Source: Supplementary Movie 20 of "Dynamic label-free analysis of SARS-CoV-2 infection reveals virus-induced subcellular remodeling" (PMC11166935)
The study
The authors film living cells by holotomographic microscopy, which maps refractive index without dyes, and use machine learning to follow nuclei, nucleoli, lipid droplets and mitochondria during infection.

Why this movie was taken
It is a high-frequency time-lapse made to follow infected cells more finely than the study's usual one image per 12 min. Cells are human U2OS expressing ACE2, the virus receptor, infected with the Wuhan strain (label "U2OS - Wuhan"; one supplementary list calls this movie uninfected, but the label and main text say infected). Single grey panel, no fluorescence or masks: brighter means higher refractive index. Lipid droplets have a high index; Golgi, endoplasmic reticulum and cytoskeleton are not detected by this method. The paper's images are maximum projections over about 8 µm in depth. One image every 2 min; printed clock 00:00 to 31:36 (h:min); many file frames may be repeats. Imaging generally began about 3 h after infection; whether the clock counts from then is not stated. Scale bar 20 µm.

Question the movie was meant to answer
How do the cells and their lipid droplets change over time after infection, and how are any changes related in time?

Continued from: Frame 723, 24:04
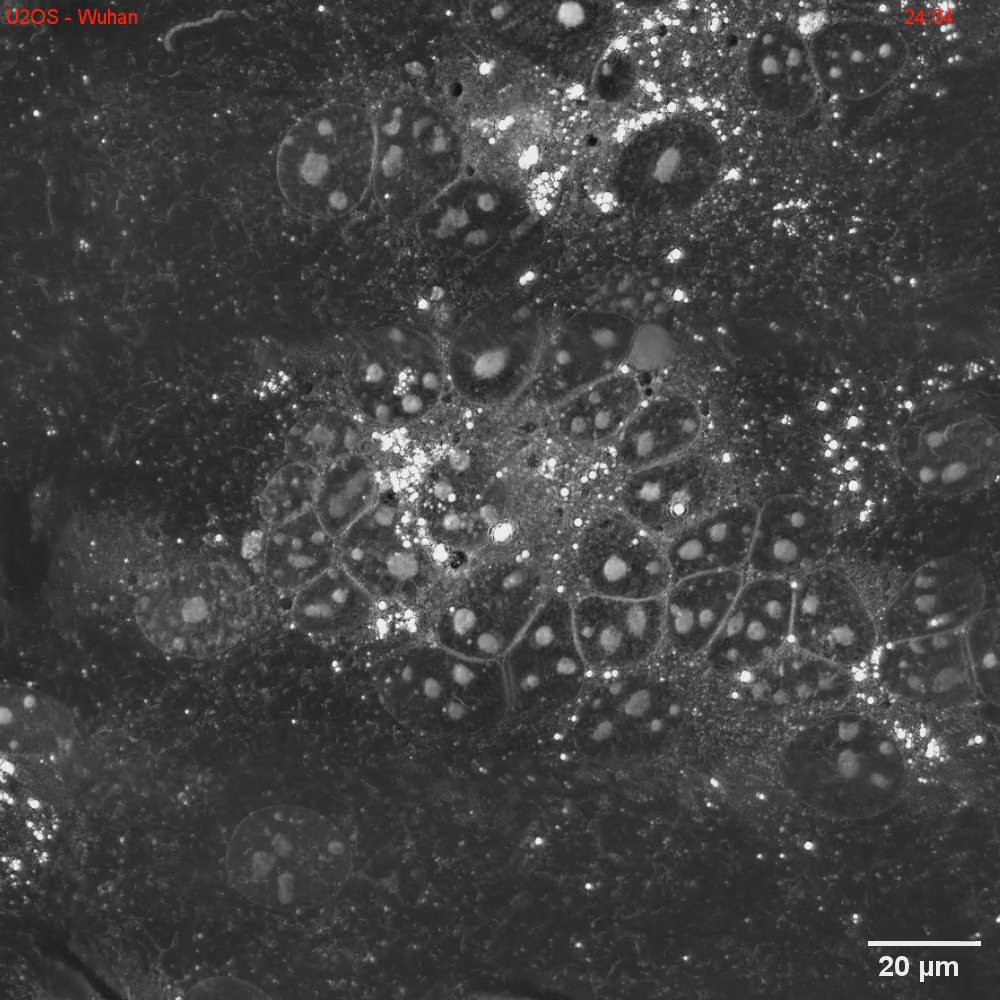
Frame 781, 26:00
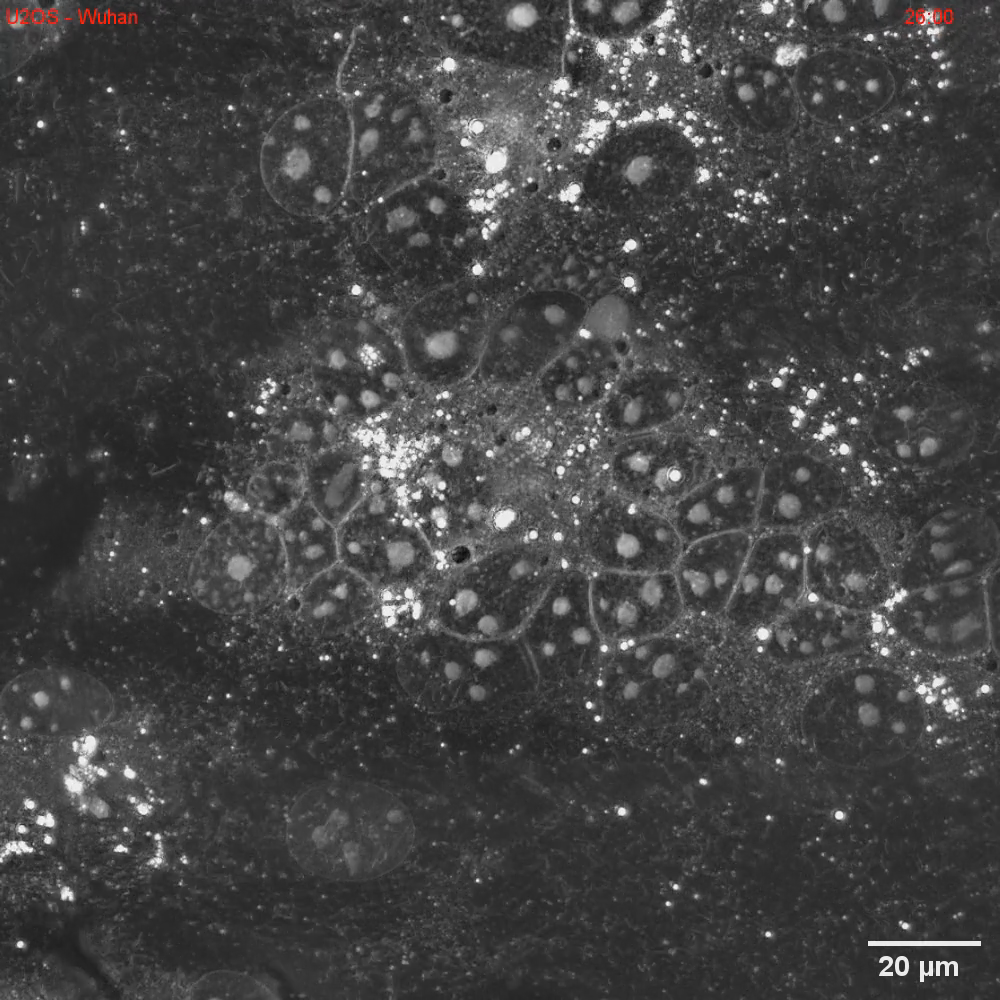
The syncytium docks the nucleus of the last separate-looking neighbour. It moves roughly 9 µm closer, and by 26:00 presses against the left flank beside a sharply seen seam, which strengthens the case for fusion and hauling. Behind it, the bare strip of substrate roughly doubles in width, so the cell's trailing margin is probably losing adhesion as the shared cytoplasm contracts. The single nucleus below shifts about 13 µm, mostly along the syncytium's lower edge and only about 5 µm closer; fusion there is unproven.

The rosette now shears, with a partial turning motion: relative to its core, upper nuclei slide about 6–9 µm leftward, lower nuclei a few micrometres rightward, and the right-hand file upward rather than farther inward. The upper group slides the same way as the upper nuclei. Crowding and uneven actomyosin pull probably cause this, with the seams carrying neighbours along.

In the upper group, a large elongated nucleolus becomes rounder, adding to that trend. Droplets mostly move with local cytoplasm. The lower-left cluster is largely entering view, but within the tissue followed since the last interval droplet area still rises by about a tenth at most, so a slow gain continues.

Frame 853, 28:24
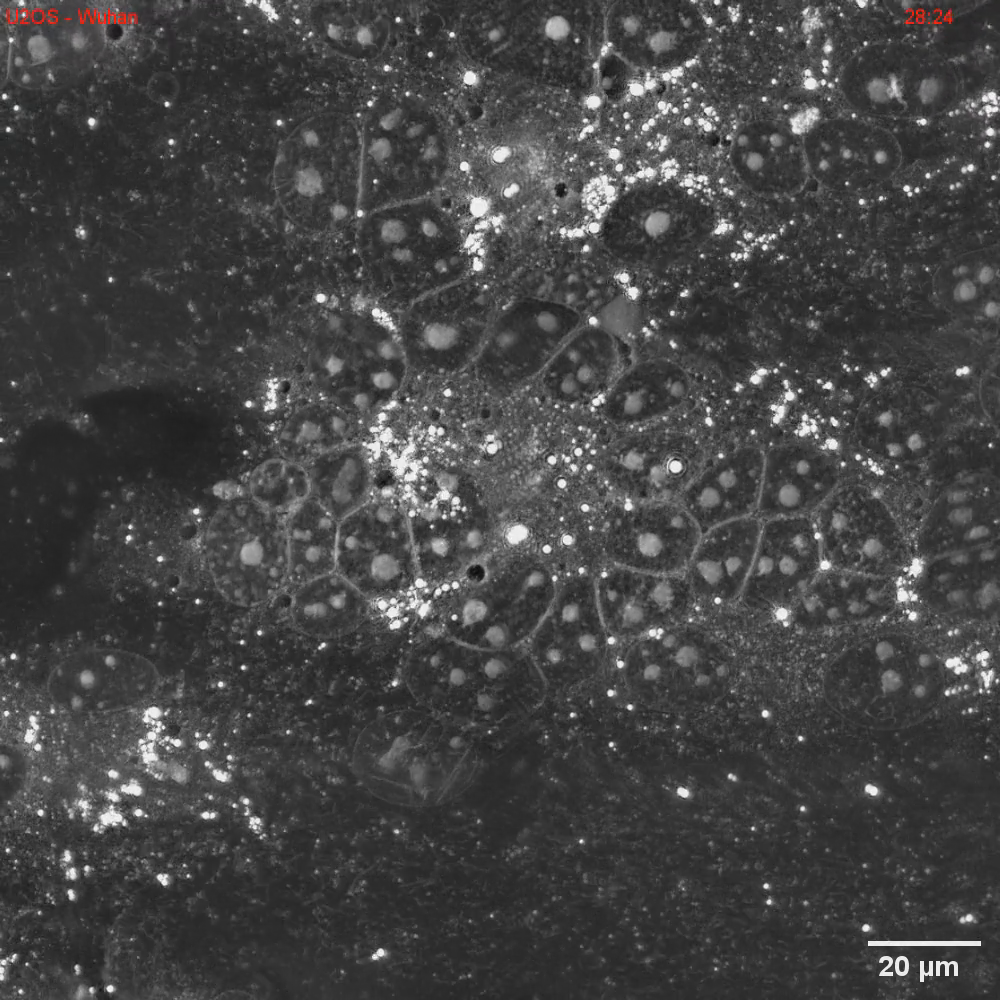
The syncytium now contracts on a larger scale and draws the upper group in. That group had kept its distance, but its large nucleus closes steadily on the rosette by about 9 µm, roughly 4 µm per hour. Its droplets travel almost equally far, so bulk contraction or cytoplasmic flow fits better than selective nuclear hauling. This weakens my case that a separate organising centre holds the group apart, although its own droplet-rich core remains distinct.

The single nucleus below moves about 15 µm and now abuts the rosette with no margin visible between them, making fusion likelier. Fine creases cross it, probably folds in an envelope strained or slackened during transport. The smooth body is squeezed from round to angular as its neighbours crowd in.

At left, the bare substrate extends into a broad crescent, suggesting that adhesion is failing under this pull.

Bright droplets increase across the field by about a fifth, with more of them rather than larger ones. Tissue moving into view and compaction contribute, but the upper group's droplets also grow by roughly a fifth over an unchanged area, so new storage probably adds to redistribution. Nuclei remain intact.

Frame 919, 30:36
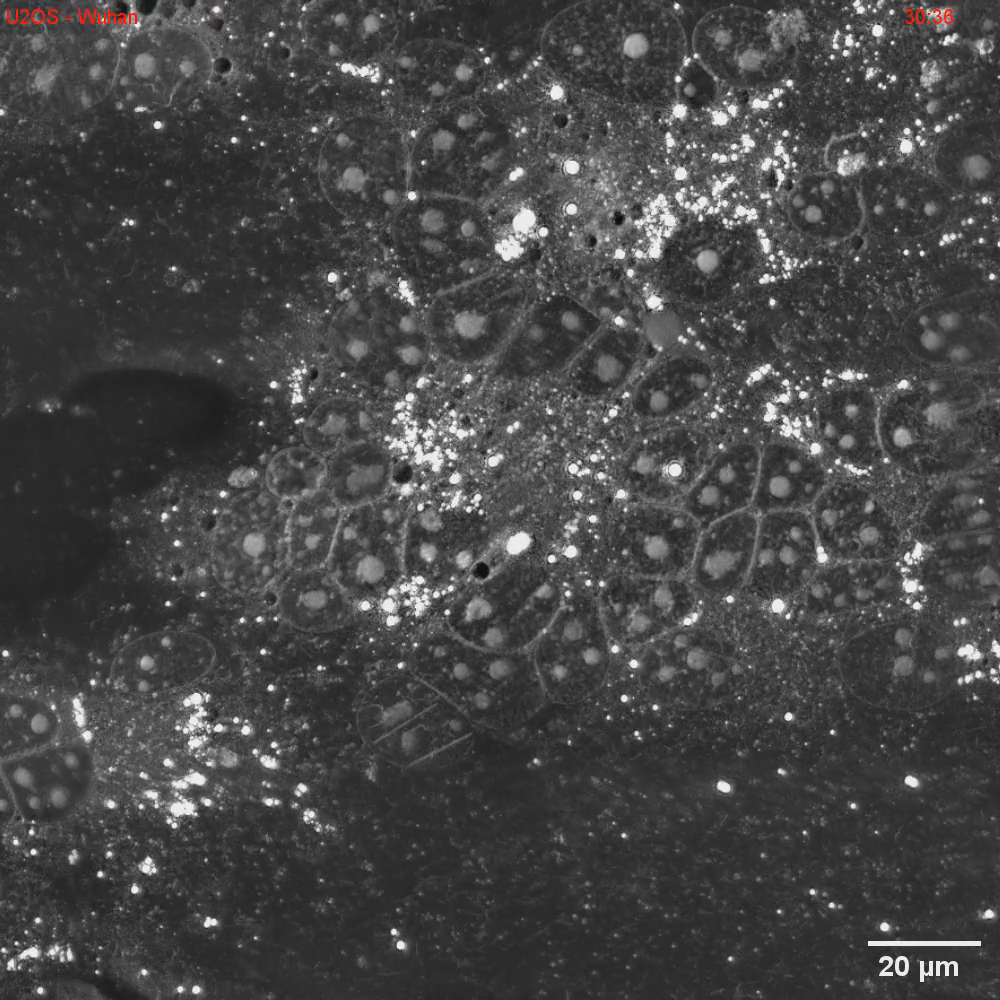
The syncytium keeps contracting, and a second multinucleated group now converges on it. That group enters at lower left with several nuclei pressed along seams. Its leading nucleus moves about 6–9 µm toward the rosette and its droplets about as far, so bulk flow probably carries both. The large upper nucleus also comes roughly 7 µm closer as it slides rightward, and the creased nucleus below moves up by about 6 µm, its folds now straight and parallel, as expected for an envelope under directional strain.

The upper rosette nuclei slide several micrometres rightward, opposite to their drift before 26:00. The earlier shear was therefore not steady rotation; the actomyosin pull probably shifts direction. The smooth body rounds up again, so its squeezing was reversible.

In one upper rosette nucleus, three nucleoli become two by about 29:20 and a single irregular mass by about 29:40 that persists. This stepwise merging supports coalescence, though overlap in projection remains possible.

Droplets gather into larger clumps in the upper group. Their total area in the field still rises by about a tenth, most of it where that group crowds together, so gathering explains much of the gain here. Nuclei remain intact.

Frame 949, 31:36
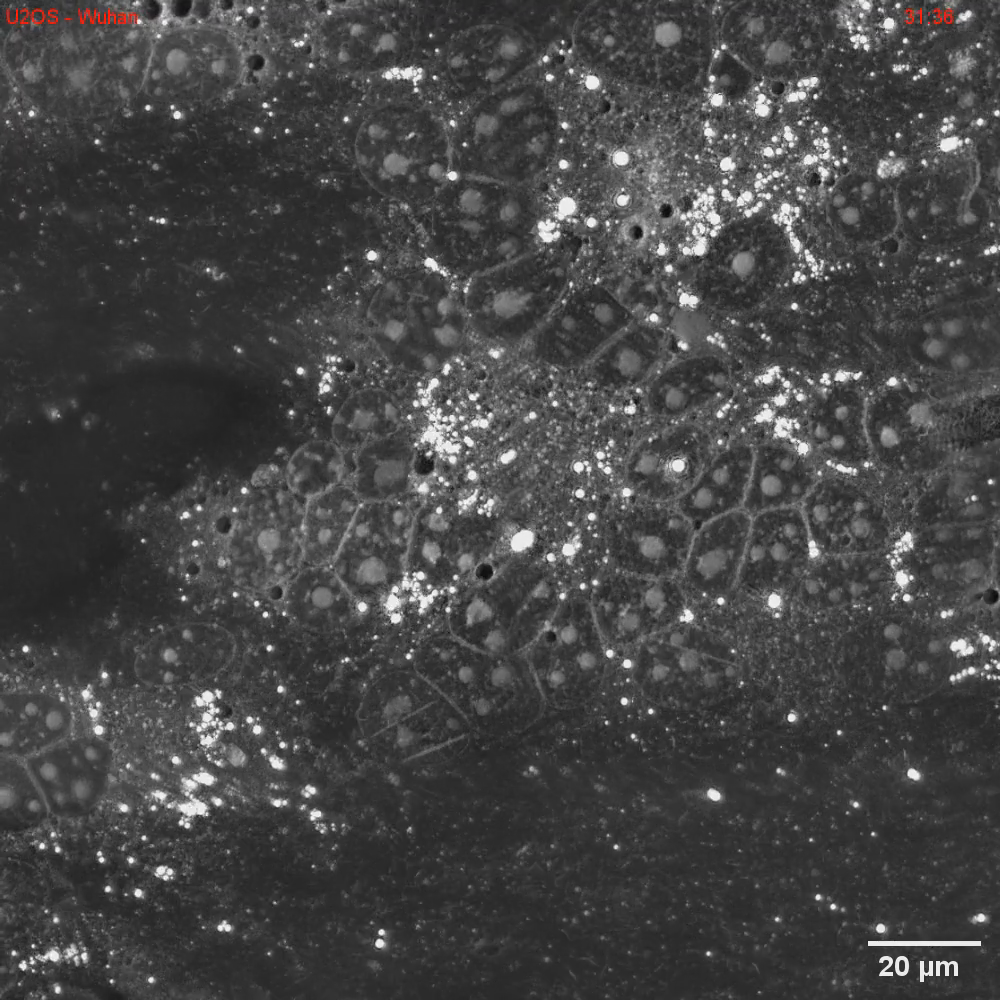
The syncytium is now shearing more than contracting. Relative to the core, the upper rosette nuclei slide about 2–6 µm rightward, most where they lie farthest from it. The upper group moves the same way by about 5–6 µm, nuclei and droplets together, while the right-hand nuclei drift about 3–5 µm toward the core, so cytoplasmic flow under uneven actomyosin pull probably carries them all. The large upper nucleus glides sideways without coming closer, so the steady approach I described has stalled. The lower-left group has also stopped advancing, within about 1–2 µm. A few small vacuoles appear among the lower nuclei and at the right; they may reflect stress.

The movie ends with intact nuclei and distinct nucleoli, and no sign of the syncytium lysing. The droplet total barely changes in this last hour, after a long rise: since 12:04 the share of the field filled by bright droplets has grown about eightfold, with more and larger droplets. Some of that is compaction and tissue moving into view, but in the tissue followed from 18:40 droplet area grows by about 60% while the tissue itself shrinks, so a net gain of stored lipid is likely. The order of events is probable fusion, nuclear gathering, then a sustained droplet rise.

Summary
ACE2 lets the virus enter these cells, and spike reaching the surface of infected cells can fuse them with ACE2-bearing neighbours. At 00:00 the cells form a spread, single-nucleus layer with few large droplets, and several still divide between 05:08 and 13:00. Probable fusion begins around 06:00–06:36, once apparently with a cell in mitosis. By 08:32 six nuclei share granular cytoplasm, and about eleven probably do by 12:04. Margins then disappear across much of the layer, usually before the nuclei travel inward. Nuclei press along straight seams into a rosette around a droplet-rich core (15:16–17:12). Microtubule motors, probably dynein, best explain nuclei that outpace their droplets; later, nuclei and droplets move together, so contraction or flow contributes. From about 24:04 the syncytium shears, and it pulls in further groups, while bare substrate at its left edge grows into a broad crescent, suggesting failing adhesion. At 31:36 nuclei remain intact and no lysis is visible. Viral spread and the motors themselves are not imaged.

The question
The movie answers this partly. Fusion and nuclear clustering come first (06:00–10:28); droplets rise clearly from about 10:28 and keep rising until about 30:36. Bright droplets fill about 0.03–0.05% of the field before 05:24, 0.2% at 12:04, 1.0% at 24:04 and 1.65% at 31:36, becoming both more numerous and larger. Contraction and tissue drifting into view inflate this, but in tissue followed from 18:40 droplet area still grows by about 60% while the tissue shrinks by about a fifth. Net storage therefore adds to pooling.

The order does not mean that fusion causes storage. In one of the study's movies of uninfected cells, droplets stay scarce for 37 h; in one of cells fused by Syncytin-1 without virus, nuclei cluster along similar seams but droplets do not build up; in another infected movie they do. Infection itself is thus the likelier cause, as in other human cells, where SARS-CoV-2 raises lipid-synthesis proteins and droplet content [PMC7773323]. Infection timing per cell and a count per nucleus are still missing.

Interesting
Nucleoli change from irregular, lobed masses (00:00, 08:32) to mostly compact, round bodies (24:04, 31:36), and in one nucleus three merge into one (29:00–29:40). Nucleoli in the Syncytin-1 movie stay lobed, while those in another infected movie round up, which points to infection rather than fusion. Coalescence is seen; reduced ribosomal RNA synthesis could underlie it. I am fairly sure of the trend, unsure of the cause. Nascent RNA labelling with nucleolar markers, in fused and unfused infected cells, would test it.

Daughters of one division can differ: after 10:04 and again after 13:00, one probably fuses while its sister stays separate for a time. Unequal contact or surface ACE2 and spike could explain this. Confidence is moderate, because overlap can mimic fusion. Membrane dyes, cytoplasmic dye mixing and surface staining would test it.

A smooth body without nucleoli can be followed from about 07:12 to the end. It first appears where a two-nucleus cell, joined to a mitotic neighbour at 06:32–06:40, respreads, and it resembles the free daughter's re-forming nucleus. It is probably a nucleus rebuilt inside a syncytium that never regained nucleoli; engulfed material or a protein condensate is less likely. Its persistence is clear, its identity inferred. DNA, lamin and viral nucleocapsid staining would distinguish these.

